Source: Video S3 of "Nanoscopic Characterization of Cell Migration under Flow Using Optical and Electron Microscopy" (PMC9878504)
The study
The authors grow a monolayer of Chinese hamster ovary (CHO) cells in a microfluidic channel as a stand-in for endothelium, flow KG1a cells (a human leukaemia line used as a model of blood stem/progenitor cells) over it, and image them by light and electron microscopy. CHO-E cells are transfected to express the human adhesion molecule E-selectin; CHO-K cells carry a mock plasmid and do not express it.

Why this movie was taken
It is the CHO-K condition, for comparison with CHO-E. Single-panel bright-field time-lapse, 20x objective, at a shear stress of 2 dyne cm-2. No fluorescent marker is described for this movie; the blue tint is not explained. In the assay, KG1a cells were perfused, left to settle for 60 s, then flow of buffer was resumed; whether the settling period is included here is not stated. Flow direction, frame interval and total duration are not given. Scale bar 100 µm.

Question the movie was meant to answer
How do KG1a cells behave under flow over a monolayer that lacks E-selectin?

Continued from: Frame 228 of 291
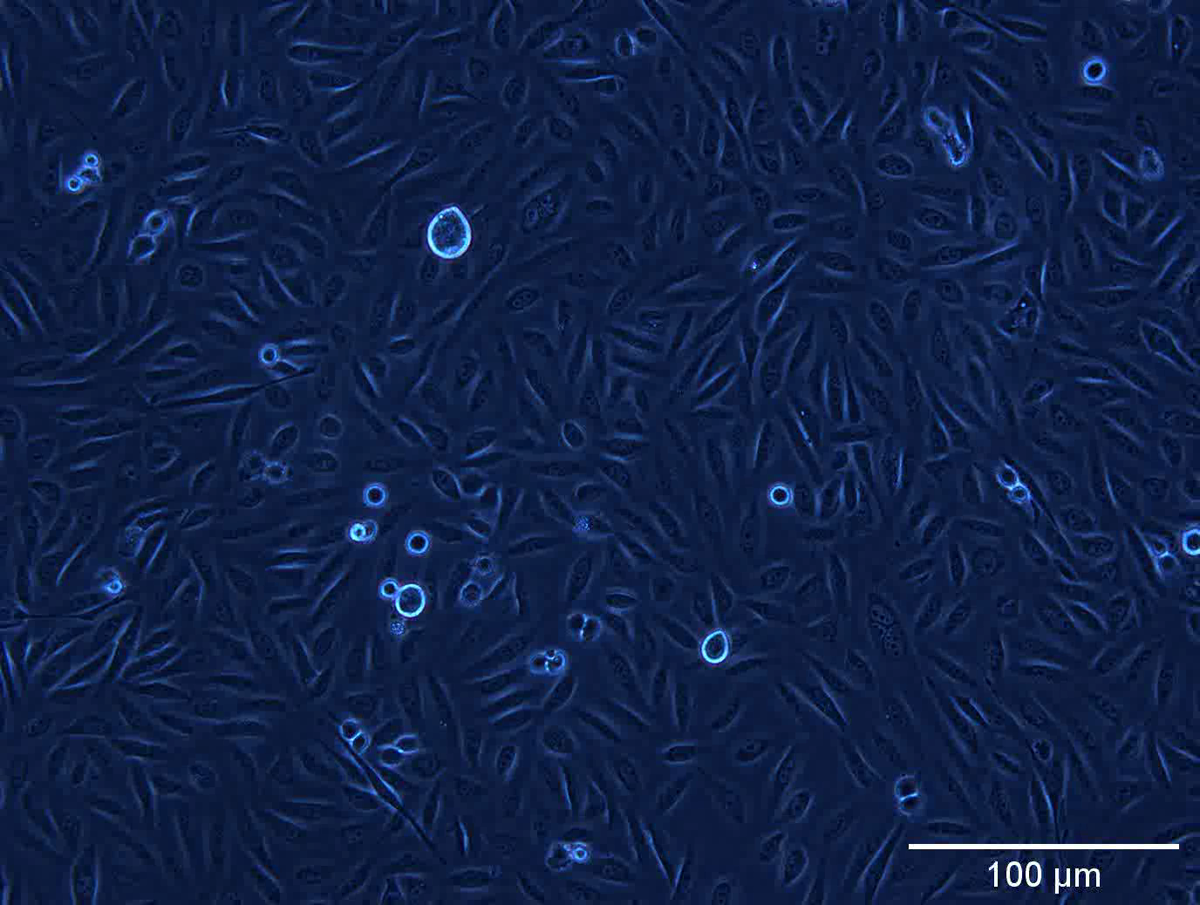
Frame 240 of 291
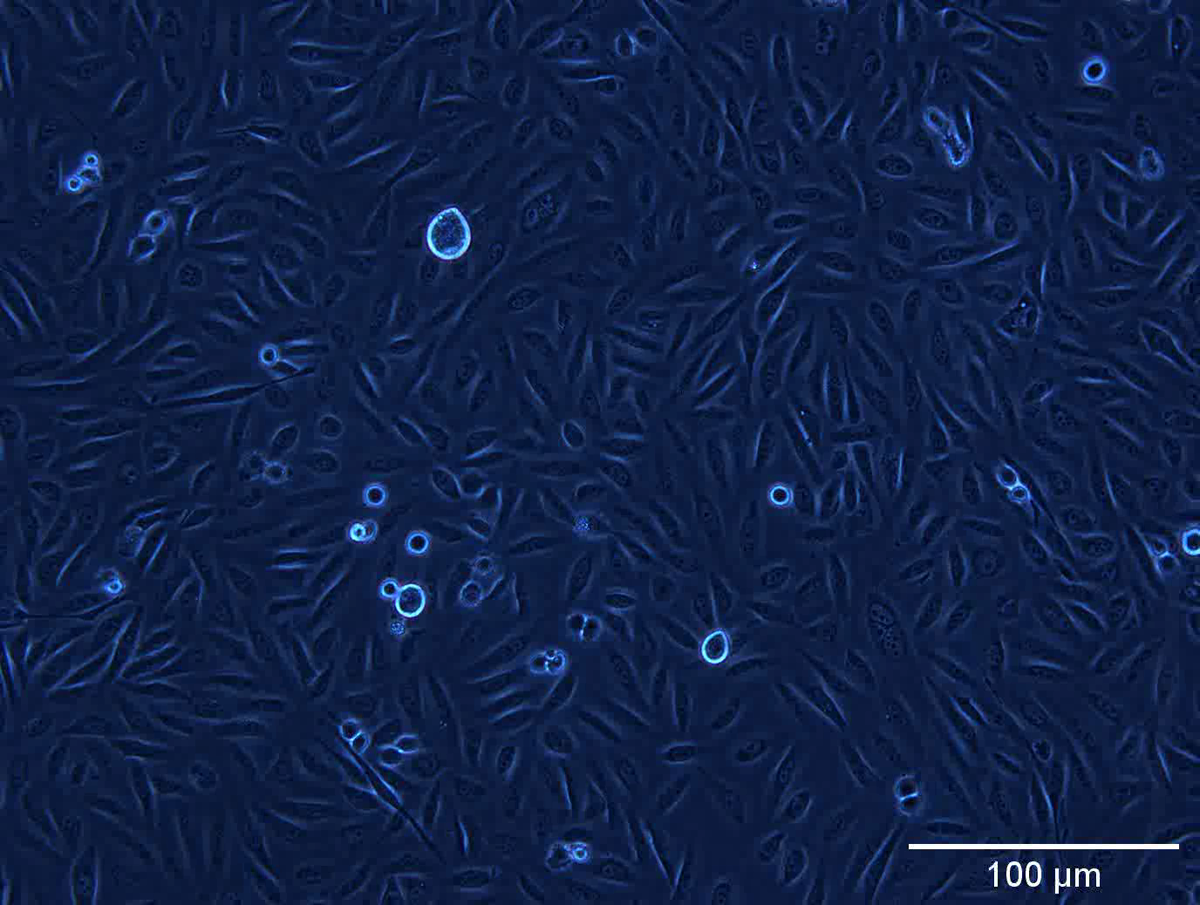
The attached cells did not visibly change over these 12 frames: attachment and drag stay balanced for every round cell still on the monolayer. None detaches and no newcomer arrests. Four or so streaks cross at frame 229, probably suspended cells passing without being slowed. The largest round cell keeps its upstream-pointing teardrop shape and shifts by about 0.3 µm. At its recent pace of about 1 µm in 33 frames, 0.3 to 0.4 µm would be expected here, so its creep is probably continuing just below what a single interval can show.

The cells that crept and then let go were lost in the first third or so of the movie, so the survivors are probably a selected, firmly held set, including CHO cells with matrix anchors. Their persistence reflects adhesion that does not need E-selectin. With so few cells passing, this interval only weakly tests whether KG1a cells can be captured without it.

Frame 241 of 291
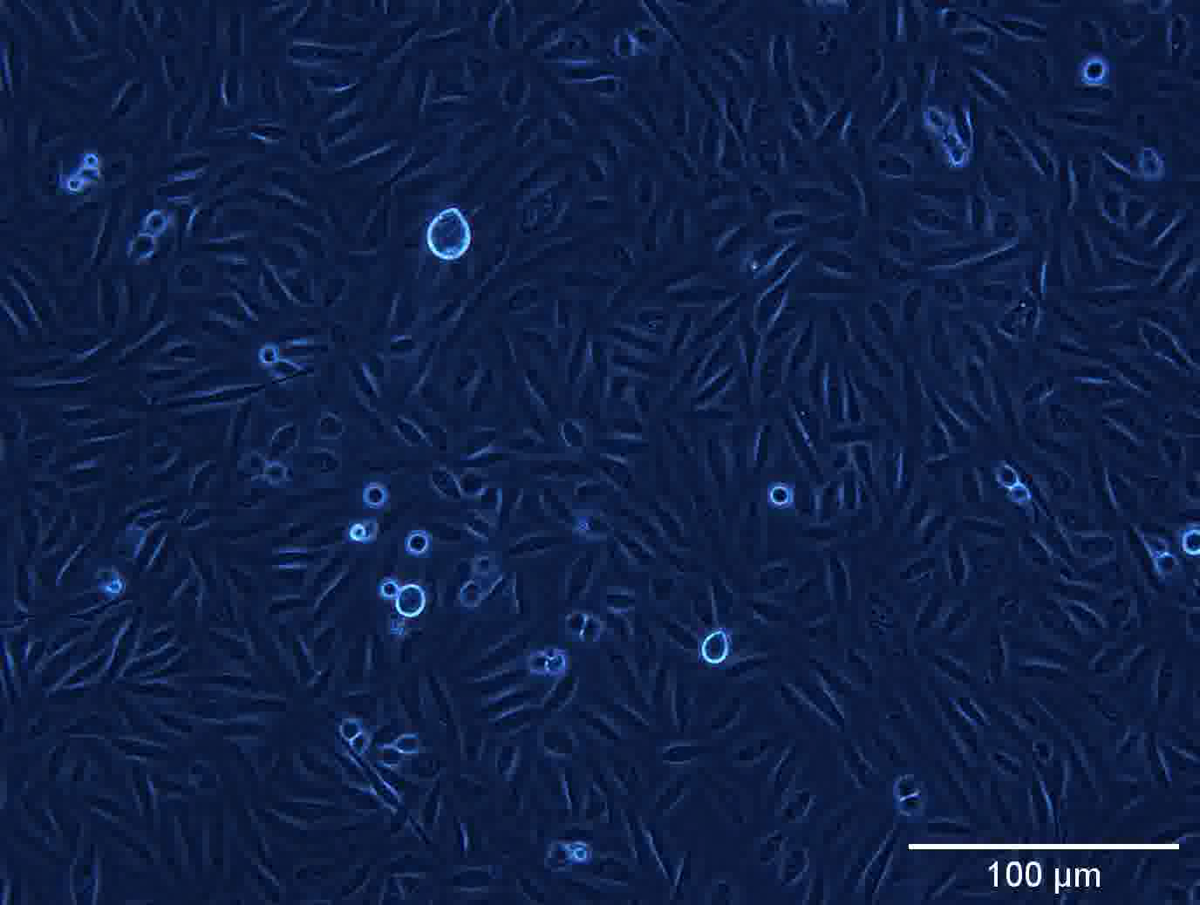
One suspended cell probably sweeps past while the attached cells hold. In this single frame step a streak about 100 µm long appears along a line over the largest round cell, yet that cell keeps its place and its upstream-pointing teardrop shape, and the passing body is neither slowed nor caught. It may have run well above the monolayer, so its passage alone does not show that contact failed to hold it.

Every other attached round cell, including the other pointed cell, stays put over an intact monolayer. At its recent creep of roughly 1 µm in 33 frames, the largest cell would move only about 0.03 µm here, far too little to see, so its stillness neither supports nor weakens slow peeling. What the step does exclude is abrupt release of any held cell, which earlier took only a few frames. The fading of nuclei in the monolayer and of granules inside the largest cell comes from compression, not from a cellular response.

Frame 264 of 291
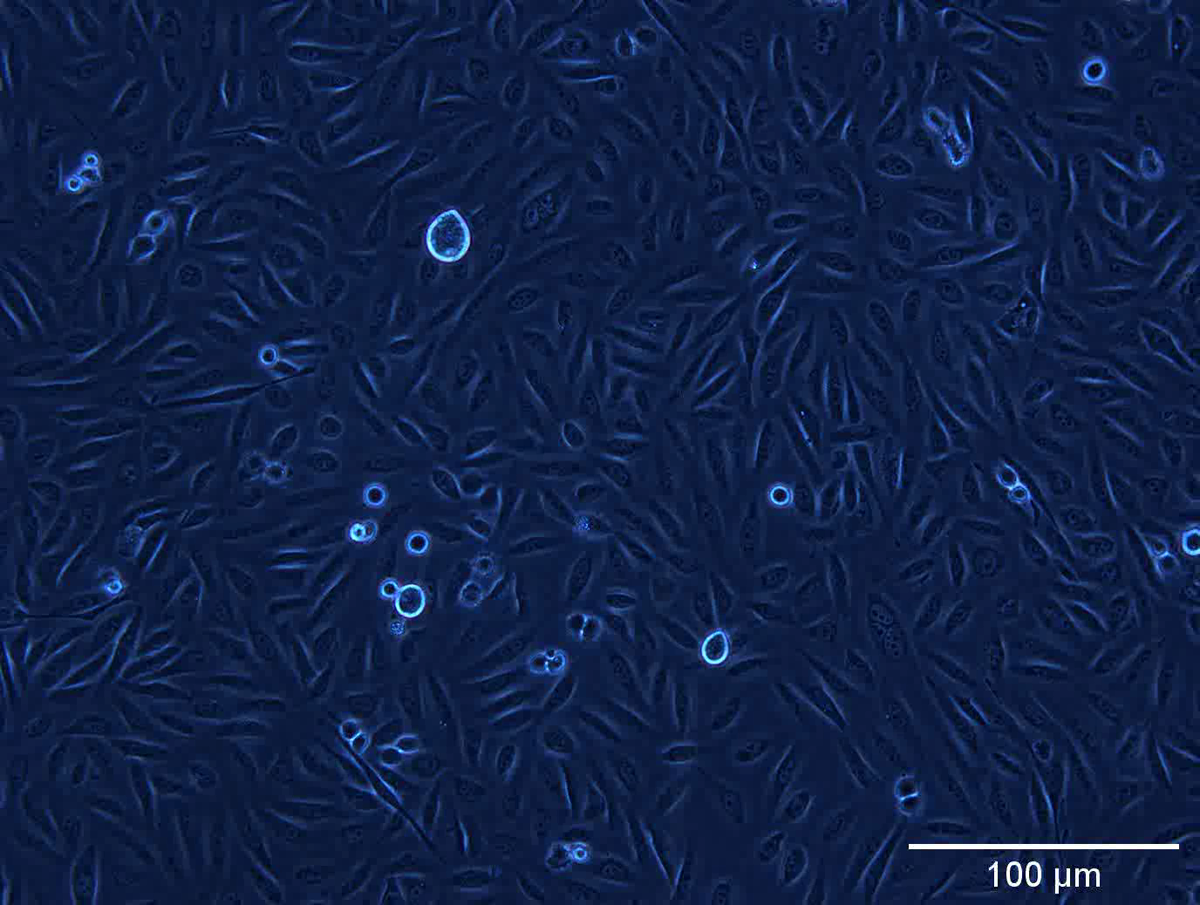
The attached cells remain in balance with flow, with the largest round cell probably still giving way very slowly. Its teardrop body sits about 0.5 to 1 µm farther downstream after 23 frames. That is close to the measurement limit, but it matches the 0.7 µm expected from its recent creep and shows no acceleration towards release. Gradual slipping or peeling of its contacts therefore remains the better reading, over a complete stop.

Sharper detail now shows granular contents in this cell, about 16 µm wide, roughly twice the width of many other attached round cells. Such a spread in size suggests that these bodies are not one uniform population. Some may be rounded or dying CHO cells, although size alone identifies none as KG1a.

Nuclei and nucleoli are visible again across the intact monolayer, supporting compression as the cause of their earlier fading. No cell clearly detaches or newly arrests, so E-selectin-independent attachment persists while capture from flow goes untested.

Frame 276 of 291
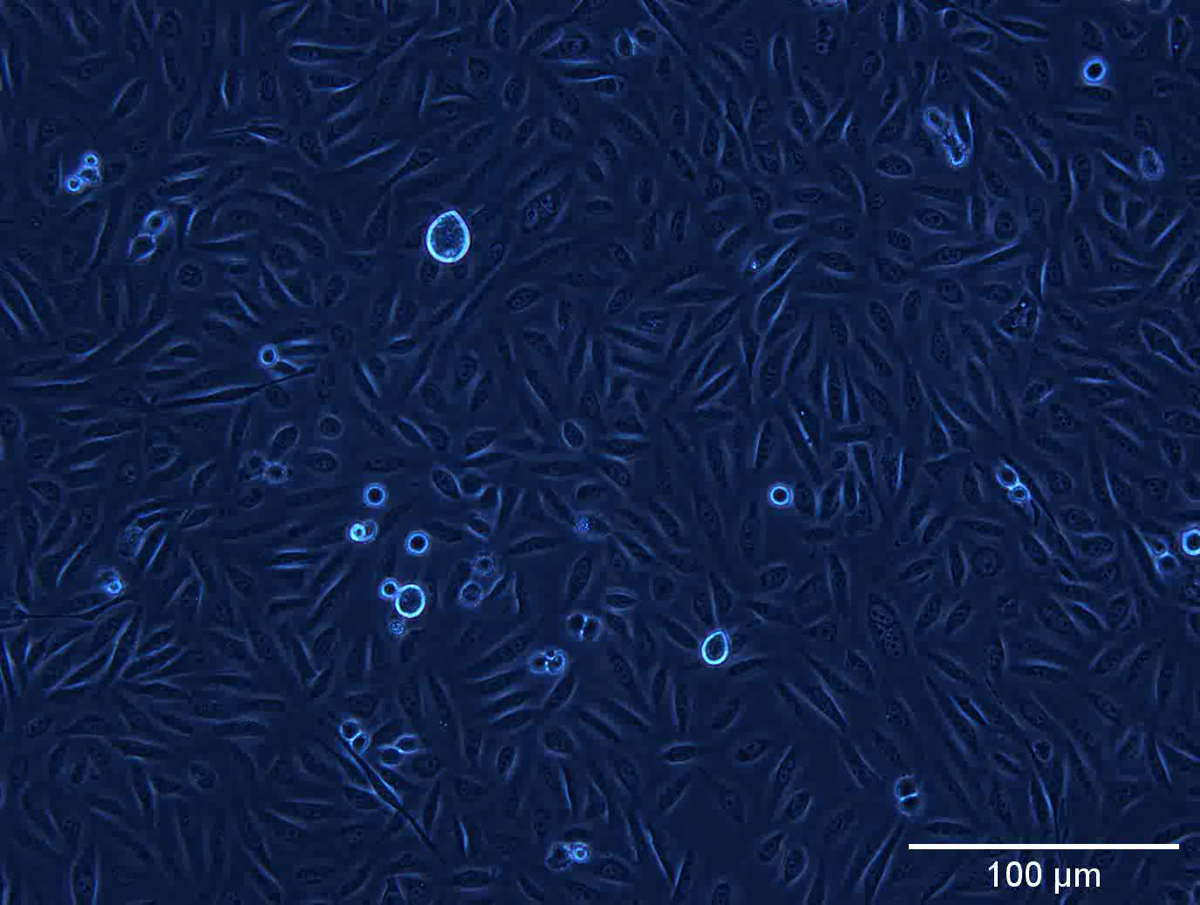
The attached cells did not visibly change over these 12 frames: every attached round cell keeps its grip against flow, the monolayer stays intact, and no newcomer arrests. The largest round cell keeps its upstream-pointing teardrop shape and sits at most about half a micrometre farther downstream. Its recent creep predicts roughly 0.4 µm, so this is compatible with slow peeling but too small to separate from a pause.

What this adds is continued absence of acceleration: both earlier creeping cells sped up before they were lost, whereas this one has now been drawn out for well over a hundred frames without doing so. Probably its contacts are numerous enough to share the drag as individual ones yield, or it is a rounding CHO cell still held by old matrix attachments.

Two streaks cross at frame 265, one of them more than 150 µm long and running past the largest cell. They are probably stray suspended cells, and neither is slowed or held.

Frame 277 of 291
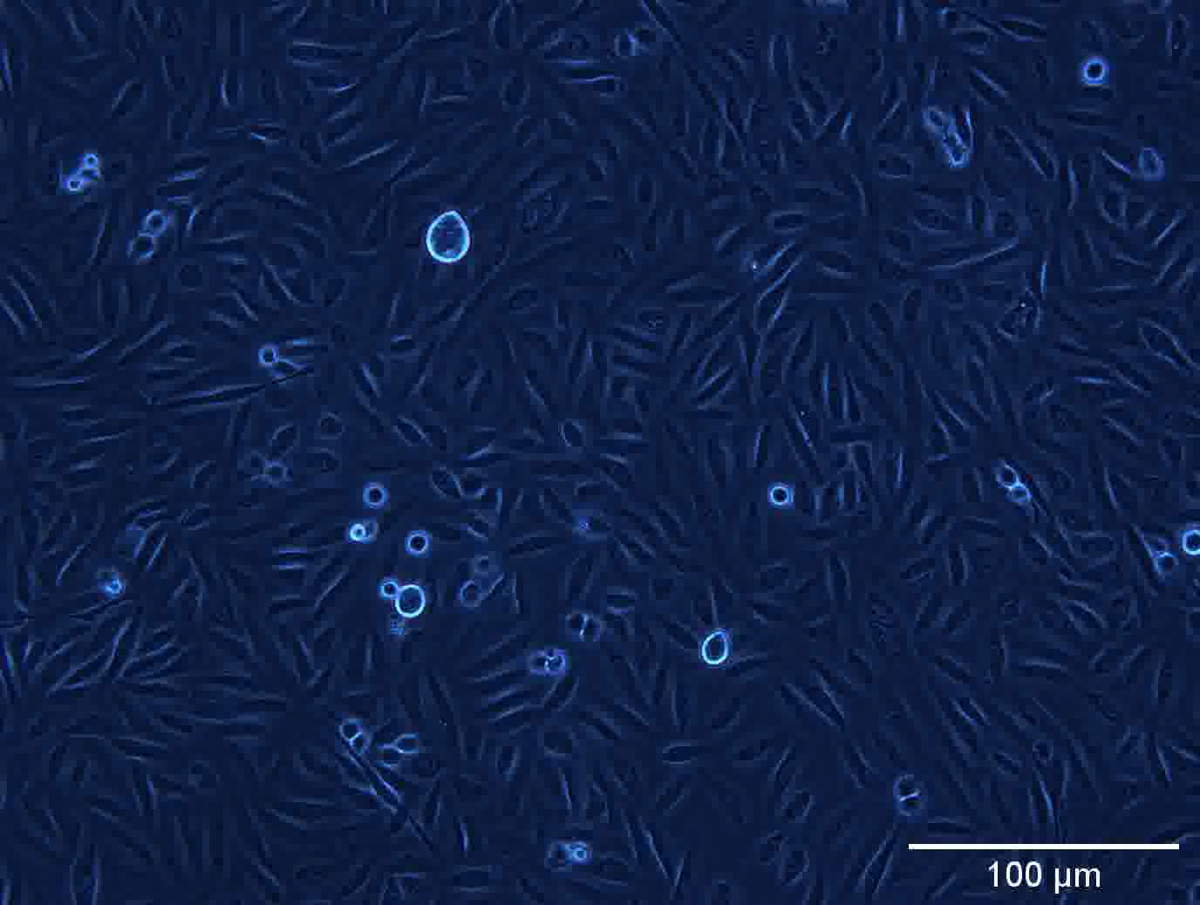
The attached cells did not visibly change in this single frame step: each attached round cell, including the teardrop-shaped largest one and the other pointed cell, keeps its place on an intact monolayer. No cell detaches or newly arrests. Two or three short, faint streaks near the upstream and downstream margins probably mark stray suspended cells entering or leaving without slowing. The largest cell's recent creep predicts only about 0.03 µm here, so its stillness cannot separate slow peeling from a pause. It does show that the cell was not abruptly released.

The small clusters and pairs also keep their spacing, so drag has not separated them from each other or from the surface. Nuclei, fine cell edges and granules soften across the whole field at once, which is compression and not a response of the CHO cells. Adhesion that does not need E-selectin therefore still balances the flow, and this step adds almost nothing about whether KG1a cells can be captured without it.

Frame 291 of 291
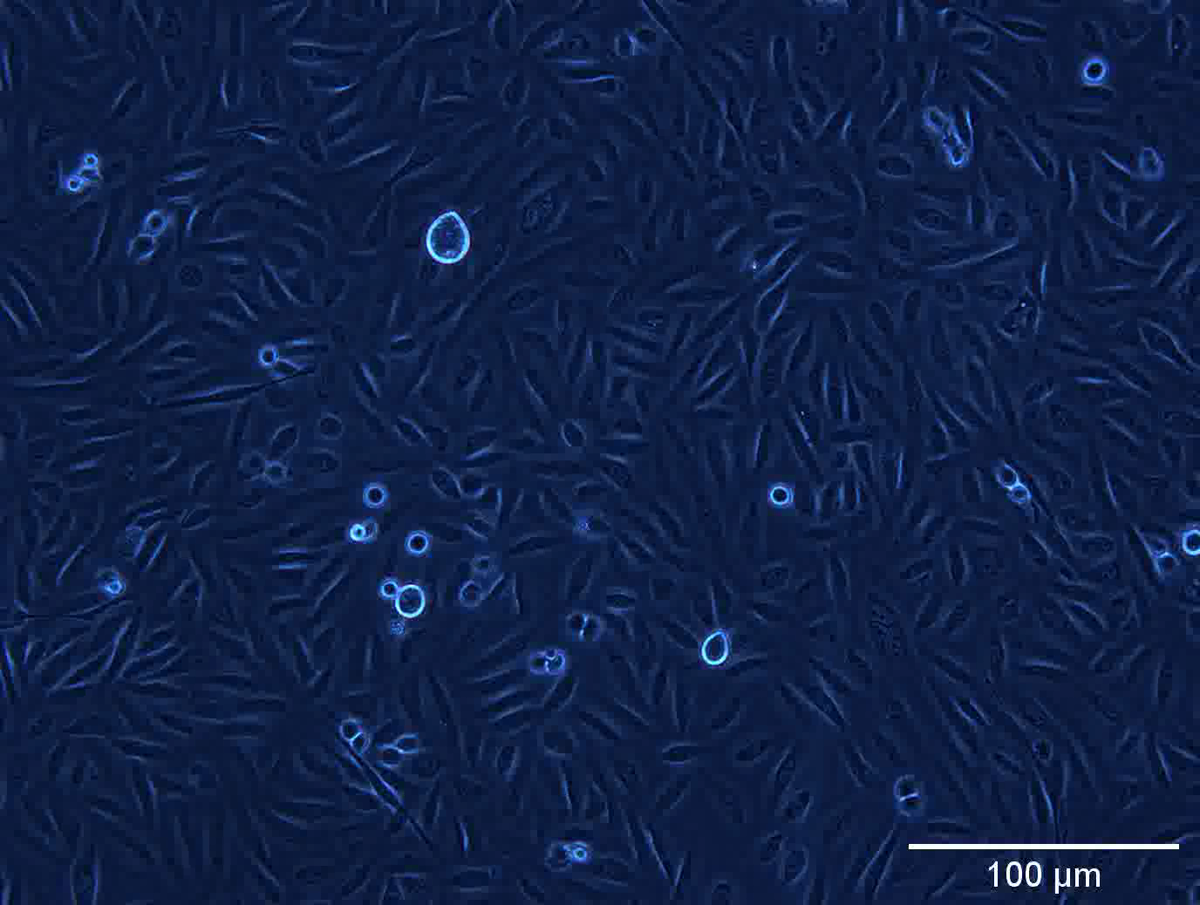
The attached cells did not visibly change over these last 14 frames: they resist flow to the end, over an intact CHO-K monolayer, with no detachment or arrest. A single streak crosses the downstream half at frame 289, probably one of the last suspended cells. The largest round cell keeps its upstream-pointing teardrop and moves about 0.3 µm, in line with slow peeling. The second pointed cell stays fixed beneath the thin line at its tip. That line has not moved since frame 1, which favours a neighbouring CHO edge over a retraction fibre.

Across the movie, the slowly travelling cells ended in loss, apart from the largest cell's very slow slip, and no cell visibly arrived and stayed, although dozens of streaks crossed per frame early on. That agrees with inefficient capture where the wall lacks E-selectin, with brief nonspecific contacts probably doing the braking. The lasting attachments predate the recording, and many may be rounded CHO cells. Without a KG1a label or the height of the passing cells, this movie alone cannot show how much E-selectin would change.

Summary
A confluent CHO-K monolayer stood in for a vessel wall without E-selectin, and flow tested how firmly round cells held to it. Most losses came early: about ten round bodies left by frame 61, nine of them by frame 25, while the monolayer stayed intact. Several first slid or crept. Two small cells crept downstream, sped up and vanished (frames 46–47 and 63–64). One slow entrant hovered at the upstream edge in frames 3–12 and was gone by 13. Another entered around frame 90, travelled unevenly, jumped about 18 µm by frame 99 and was gone by 109. Probably a few nonspecific contacts braked these cells and then failed.

Meanwhile, streaks of fast-moving material, probably suspended cells, covered the field at first and then washed out: about 30 at frame 97, 15 at 133, about 6 at 157, three to five at 169–229 and none to two from 241. The field darkened over the same period, as expected if fewer cells scattered light, though an illumination change is possible.

The remaining round cells stayed attached to frame 291, but not all were still. The largest crept about 13 µm overall, without a real pause and gradually slowing, and became a teardrop. The second pointed cell shifted about 3 µm. No frame interval is given, so times are frame numbers.

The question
Largely answered for capture, less so for identity. Over a wall lacking E-selectin, weakly held round cells washed away, dozens of probably suspended cells per frame passed without arrest in roughly the first 100 frames, and both slow entrants were lost. I saw no cell arrive and stay, and no confirmed rolling. The paper's companion movies sharpen this. Over CHO-E, 80 to 110 bright features moved downstream in each 12-frame interval sampled, throughout the movie, against none to six here. With EDTA over CHO-E, movement was again none to six and ended early. That fits calcium-dependent E-selectin binding, known for KG1a cells from related work (PMC8280113). Many round bodies also sat still in the EDTA movie, so fixed round cells need not be selectin-bound KG1a cells. Cell dose, monolayer appearance and frame interval may differ between movies, the height of the passing cells is unknown, and shape cannot separate KG1a cells from rounded or dying CHO cells. Labelled KG1a cells and matched arrival counts would settle these points.

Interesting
1. The largest cell creeps without release. Its upstream tip moved roughly 12 µm and its downstream end about 15 µm, so the attachment gave ground while the body lengthened from about 16.5 to 19.5 µm. In the first interval both ends moved equally, so it slid before it stretched. This may be gradual peeling or tether extension; KG1a cells rolling on E-selectin do draw out anchored membrane tethers (PMC8280113), but none is visible here. I am confident of the movement, not the mechanism. Stopping flow would test for elastic recoil; a membrane dye and electron microscopy could reveal tethers.

2. Two creeping cells accelerated before release, and the newcomer jumped before it was lost, which suggests load passing to fewer contacts. With three examples, unknown identity and compression blurring the newcomer's last frames, confidence is low to moderate. Fast tracking during shear steps, with and without EDTA or integrin blockade, would test whether cation-dependent adhesion matters.

3. The second pointed cell started slightly oval and lengthened from about 11 to 13 µm, faster at first and slowly to the end. The thin line beyond its tip kept the same position from frame 1, between CHO cells, which favours a CHO edge over a stretched fibre. The cell may be viscoelastic and anchored at its upstream end. The shape change is clear; the anchor is uncertain. Labelling CHO and KG1a membranes differently, then locating the same cell by electron microscopy, would decide.

